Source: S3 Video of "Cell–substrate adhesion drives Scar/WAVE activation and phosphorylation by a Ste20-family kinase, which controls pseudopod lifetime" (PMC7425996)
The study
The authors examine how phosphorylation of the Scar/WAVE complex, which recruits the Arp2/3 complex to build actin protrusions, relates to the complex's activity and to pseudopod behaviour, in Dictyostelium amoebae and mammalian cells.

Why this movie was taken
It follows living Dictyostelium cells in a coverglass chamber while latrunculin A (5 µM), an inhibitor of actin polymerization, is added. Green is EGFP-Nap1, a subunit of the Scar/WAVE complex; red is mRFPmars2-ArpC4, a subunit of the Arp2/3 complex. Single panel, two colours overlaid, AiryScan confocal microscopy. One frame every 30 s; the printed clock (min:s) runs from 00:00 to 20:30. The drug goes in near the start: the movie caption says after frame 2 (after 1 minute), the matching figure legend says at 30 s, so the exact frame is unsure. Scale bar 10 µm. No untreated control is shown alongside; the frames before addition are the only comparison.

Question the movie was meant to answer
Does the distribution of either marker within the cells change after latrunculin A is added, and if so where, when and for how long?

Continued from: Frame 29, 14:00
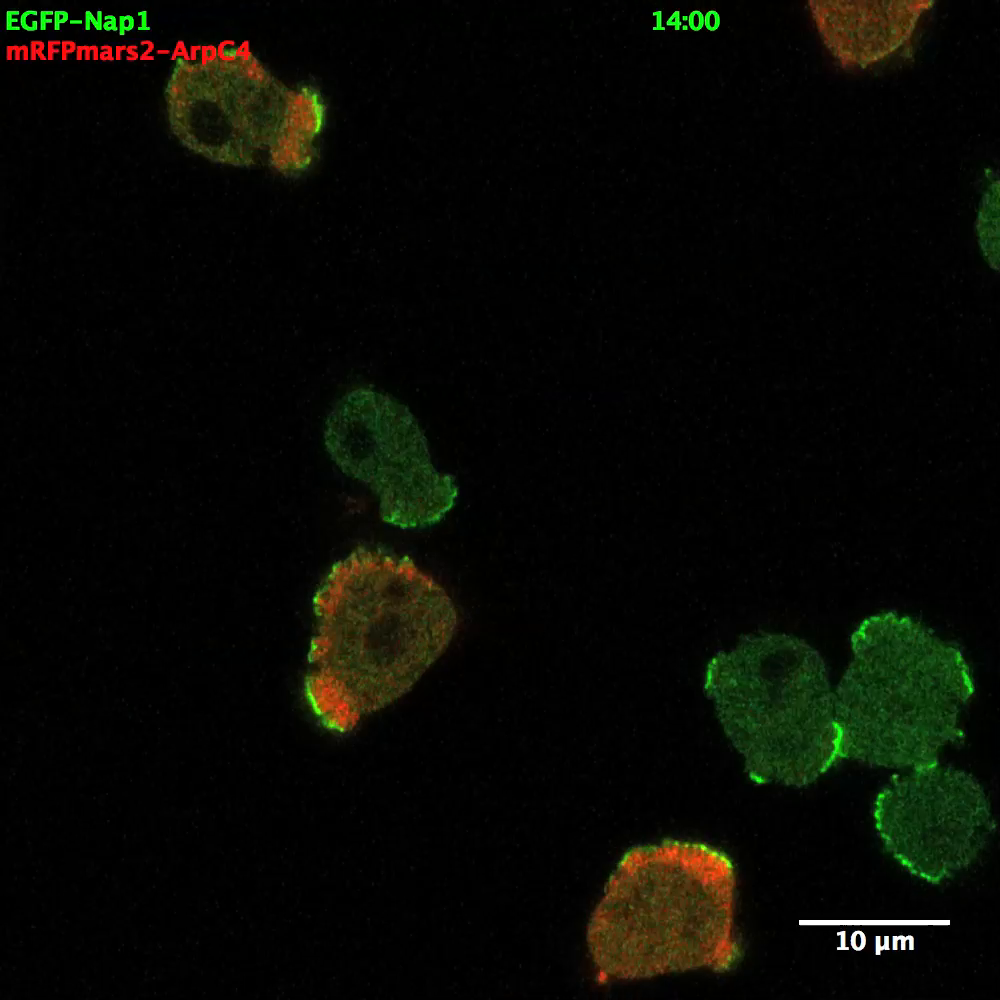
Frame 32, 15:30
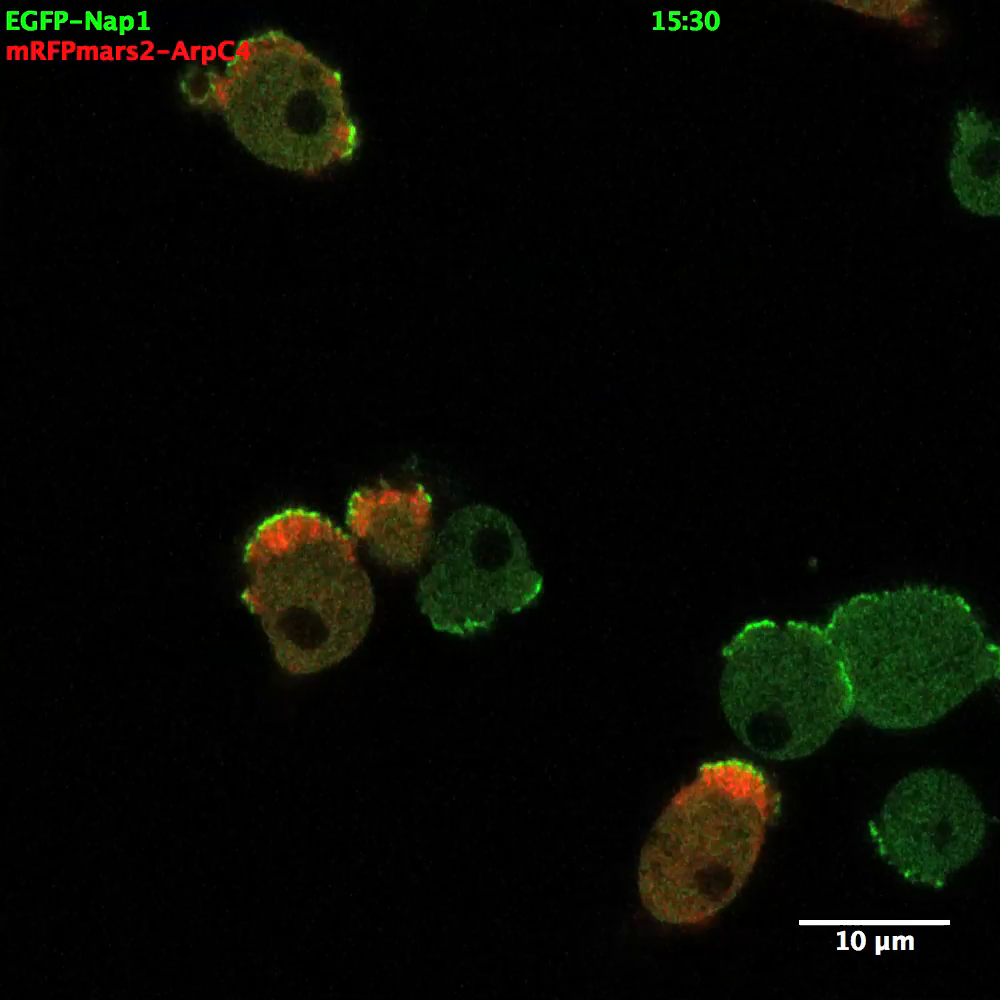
The cells still relocate fronts about fourteen minutes after the probable drug addition. The central cell loses its dense lower lobe by 14:30 and rebuilds a Nap1-capped one there by 15:00. By 15:30 it has lost that too, and a broad Nap1-edged ArpC4 crescent 2–3 µm deep fills the opposite end, probably through front competition. The lower cell keeps its front throughout, clears side and rear patches, and elongates behind it, as in stable polarity.

In earlier work, Dictyostelium cells left for 15 min in 5 µM latrunculin A became spherical, without detectable cortical actin or SCAR at their signalling patches (PMC5154761). These cells are still irregular, mobile and rimmed with Nap1, so inhibition here is probably incomplete.

The upper cell's protrusion broadens, then shrinks to a small cap. Opposite it, a Nap1-rimmed ring about 2 µm wide appears with ArpC4 at its base, perhaps a macropinocytic cup in section or a collapsing knob.

A small doubly labelled profile emerges beside the central cell, probably the displaced round neighbour returning to the plane. In the Nap1-rich group, recruitment extends along the contact between two cells, again arguing against suppression by contact.

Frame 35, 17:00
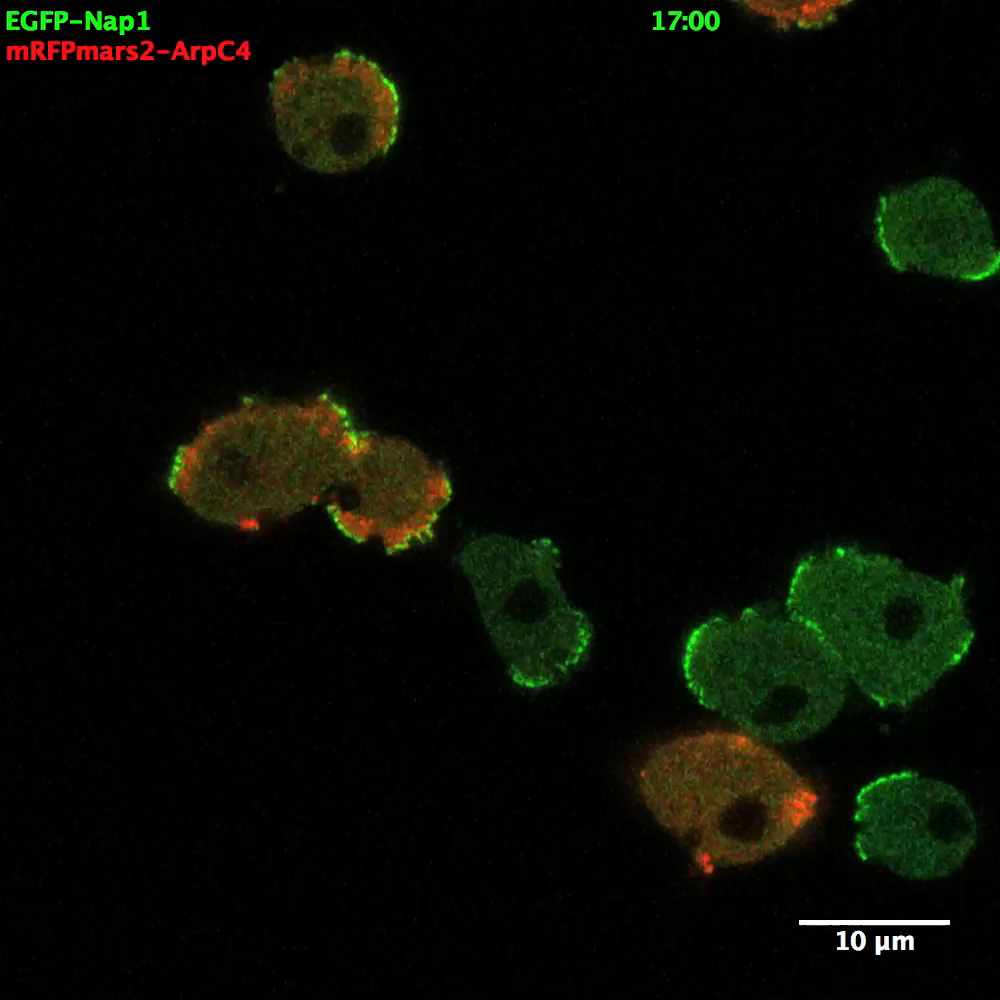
The cells are still retiring and replacing fronts about sixteen minutes after the probable drug addition, with bright Nap1 on 19–27% of the outlines, well above the 3–5% at the start. The lower cell's polarity proves less stable than I suggested at 15:30. Its broad front presses against the Nap1-rich cell at 16:00 and is gone by 16:30, leaving an ArpC4 patch on its flank and another at its rear, both with little or no Nap1 by 17:00. These may be networks outlasting Scar/WAVE, or Arp2/3 activated by WASP; contact may have ended the front, although recruitment persists at other contacts.

The central cell exchanges its deep crescent for two opposed Nap1-capped zones, one beside the contact, and elongates between them. The round neighbour, larger again in this plane, moves its main front from its upper side to its lower one.

The upper cell's ring disappears by 16:00 without a visible internal vesicle, so cup closure and collapse remain indistinguishable. By 17:00 it has a long Nap1 arc over ArpC4.

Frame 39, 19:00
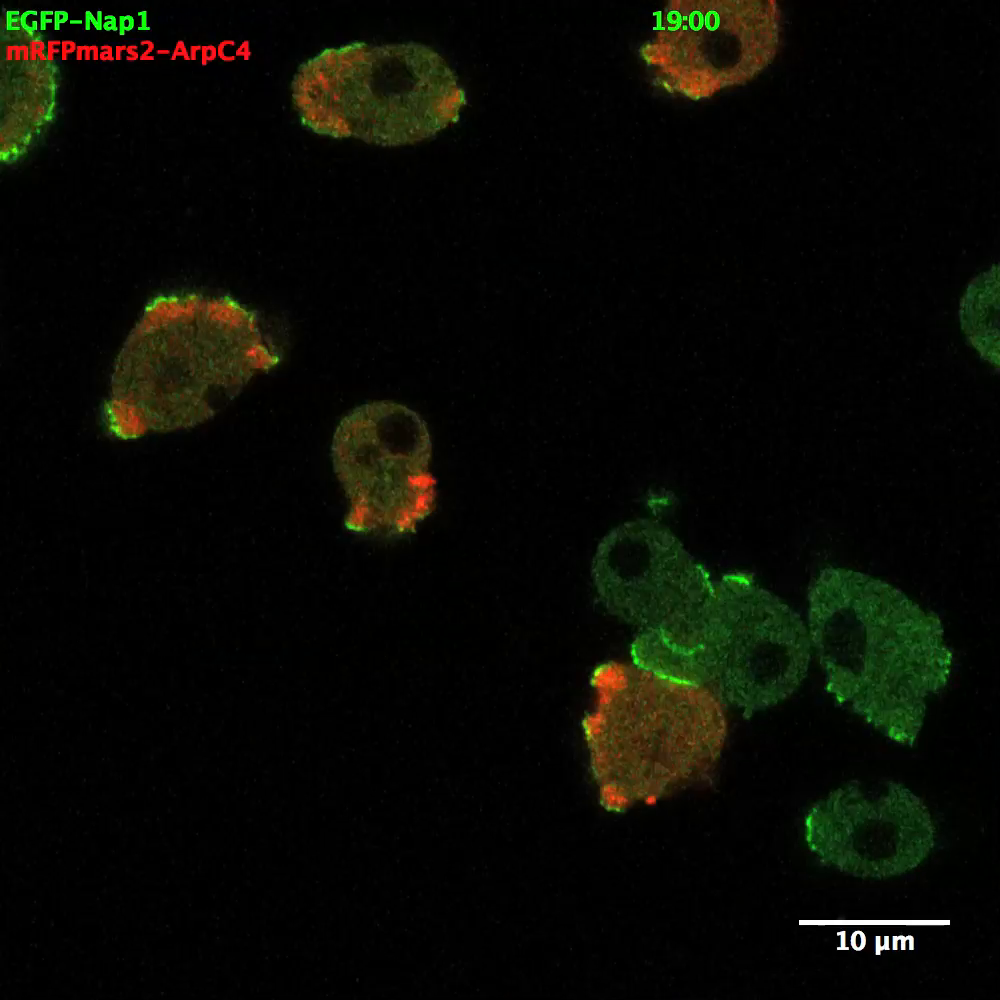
The cells still dismantle fronts, rebuild them and move apart about eighteen minutes after the probable drug addition, so some force-producing actin probably remains. The lower cell's two Nap1-poor ArpC4 patches shrink to small remnants by 17:30, favouring networks that outlasted Scar/WAVE. By 18:00 it starts new zones at its contact with the Nap1-rich cell and at a lower corner. ArpC4 then lines the whole side between them, before resolving into partly Nap1-edged patches, so contact does not bar a new front.

The central cell stretches an ArpC4-rich, Nap1-poor extension toward the round neighbour at 18:00. By 18:30 the two have separated, and by 19:00 it has a broad Nap1-edged band. The neighbour keeps its ArpC4 front on the side leading away, as expected for active migration. The upper cell favours one end at 18:30, then the opposite by 19:00, again resembling front competition.

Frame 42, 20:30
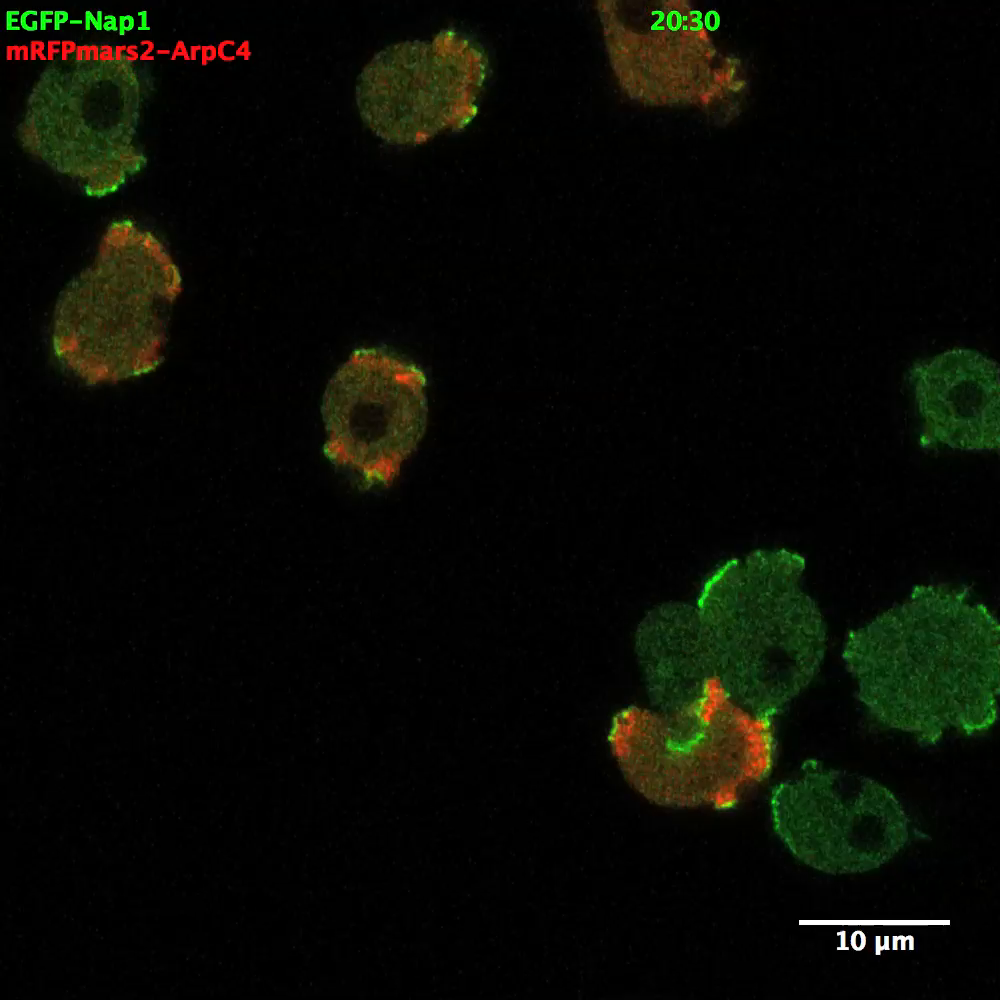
The cells are still retiring and replacing Scar/WAVE fronts at the end of the recording, about 20 minutes after the probable drug addition. The central cell fuses its band into a broad Nap1-edged front with deep ArpC4 by 19:30 and splits it by 20:00, while its rear regains both markers. By 20:30 it has a front along one side and small opposite patches. The round neighbour keeps recruiting at opposed sites, and the large Nap1-rich cell rounds up with short patches around most of its rim. Such scatter could reflect weakened front competition under latrunculin, but similar patterns reversed earlier.

The lower cell becomes cup-shaped around its Nap1-rich neighbour. The inner Nap1 arc has little ArpC4 and probably belongs to that neighbour, so indentation is likely.

Overall, sites turn over but the shared change lasts: bright Nap1 still covers 16–19% of the outlines, against 3–5% in the first three frames, and ArpC4 lines about half of the doubly labelled edge. Scar/WAVE is thus recruited more, or released less, than at the start. Shape change and movement suggest that some actin assembly remains, but unlabelled actin could be largely inhibited.

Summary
These amoebae recruit Scar/WAVE to the plasma membrane, where it is known to activate Arp2/3, which builds the branched actin that pushes protrusions out. Nap1 forms a thin outer rim, and ArpC4 fills a zone behind it. From 00:00 to 01:00 the cells are lobed or spiky and change shape fast, with bright Nap1 on only 3–5% of their outlines. Several cells are smooth at 01:30. From 02:00 Nap1 spreads, reaching 12% of the outlines at 02:00 and 27% at 03:30. ArpC4 gathers beneath it, 2–3 µm deep in places. Meanwhile cell bodies become steadier: outlines 30 s apart overlap by about 80% at 04:00, against 20–43% up to 01:30, although early shifts of the field exaggerate the difference.

For the rest of the movie most fronts start, split and disappear within 30–60 s, though the lower cell keeps one for about 5 min (10:30–16:00). At several sites Nap1 leaves before ArpC4 (07:30–08:30), and at one it arrives before ArpC4 fills in (08:30–09:30). Many cells become rounder, yet they still deform and move. Neither marker leaves the edge.

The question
Yes: both markers shift to the cell edge. Nap1 rises from 01:30–02:00, about 1–1.5 min after the probable addition, and peaks at 03:30. It then holds at about 14–27% of the outlines until 20:30, at least three times its starting level, although most individual patches are brief. ArpC4 lines about 60–70% of the doubly labelled edge at 02:30–04:00 and mostly 45–65% afterwards, against 17–35% at the start. Cytoplasmic Nap1 falls by about 13% by 03:30 while whole-cell Nap1 does not, which points to redistribution, not bleaching; ArpC4 dims slowly later, so bleaching may affect it.

This fits greater Scar/WAVE recruitment, or slower removal, when actin assembly is impaired. A separate study also reports enhanced Scar/WAVE and Arp2/3 recruitment after 5 µM latrunculin A in Dictyostelium (PMC8700165). This movie alone does not prove the cause: the baseline is two or three frames, cells shift and change plane, there is no untreated control, and actin is unlabelled. Inhibition may be incomplete, because 15 min at the same dose elsewhere made cells spherical, with no visible filaments and SCAR lost from patch edges (PMC5154761).

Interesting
1. Scar/WAVE and Arp2/3 appear out of step, Nap1 arriving and leaving first (07:30–09:30). ArpC4 could mark network outlasting its activator. I am fairly confident about loss, less about arrival, which rests on one clear site. Imaging every 1–2 s with an F-actin reporter would test it.

2. Fronts keep switching sides throughout, one often growing as another fades. Upstream signalling, perhaps Ras or Rac, could drive this even if actin is largely inhibited; PIP3 patches persist in latrunculin (PMC5154761). I am moderately sure of the switching, unsure of its cause. Reporters for active Ras or Rac and F-actin, across latrunculin doses, would separate signalling from assembly.

3. Nap1 forms bright arcs at some cell contacts (11:30, 14:00, 15:30), so contact does not simply suppress recruitment. It might promote it, or the fronts may meet by chance. I am unsure. Comparing Nap1 on contacting and free membrane in many cells, with and without drug, would test this.

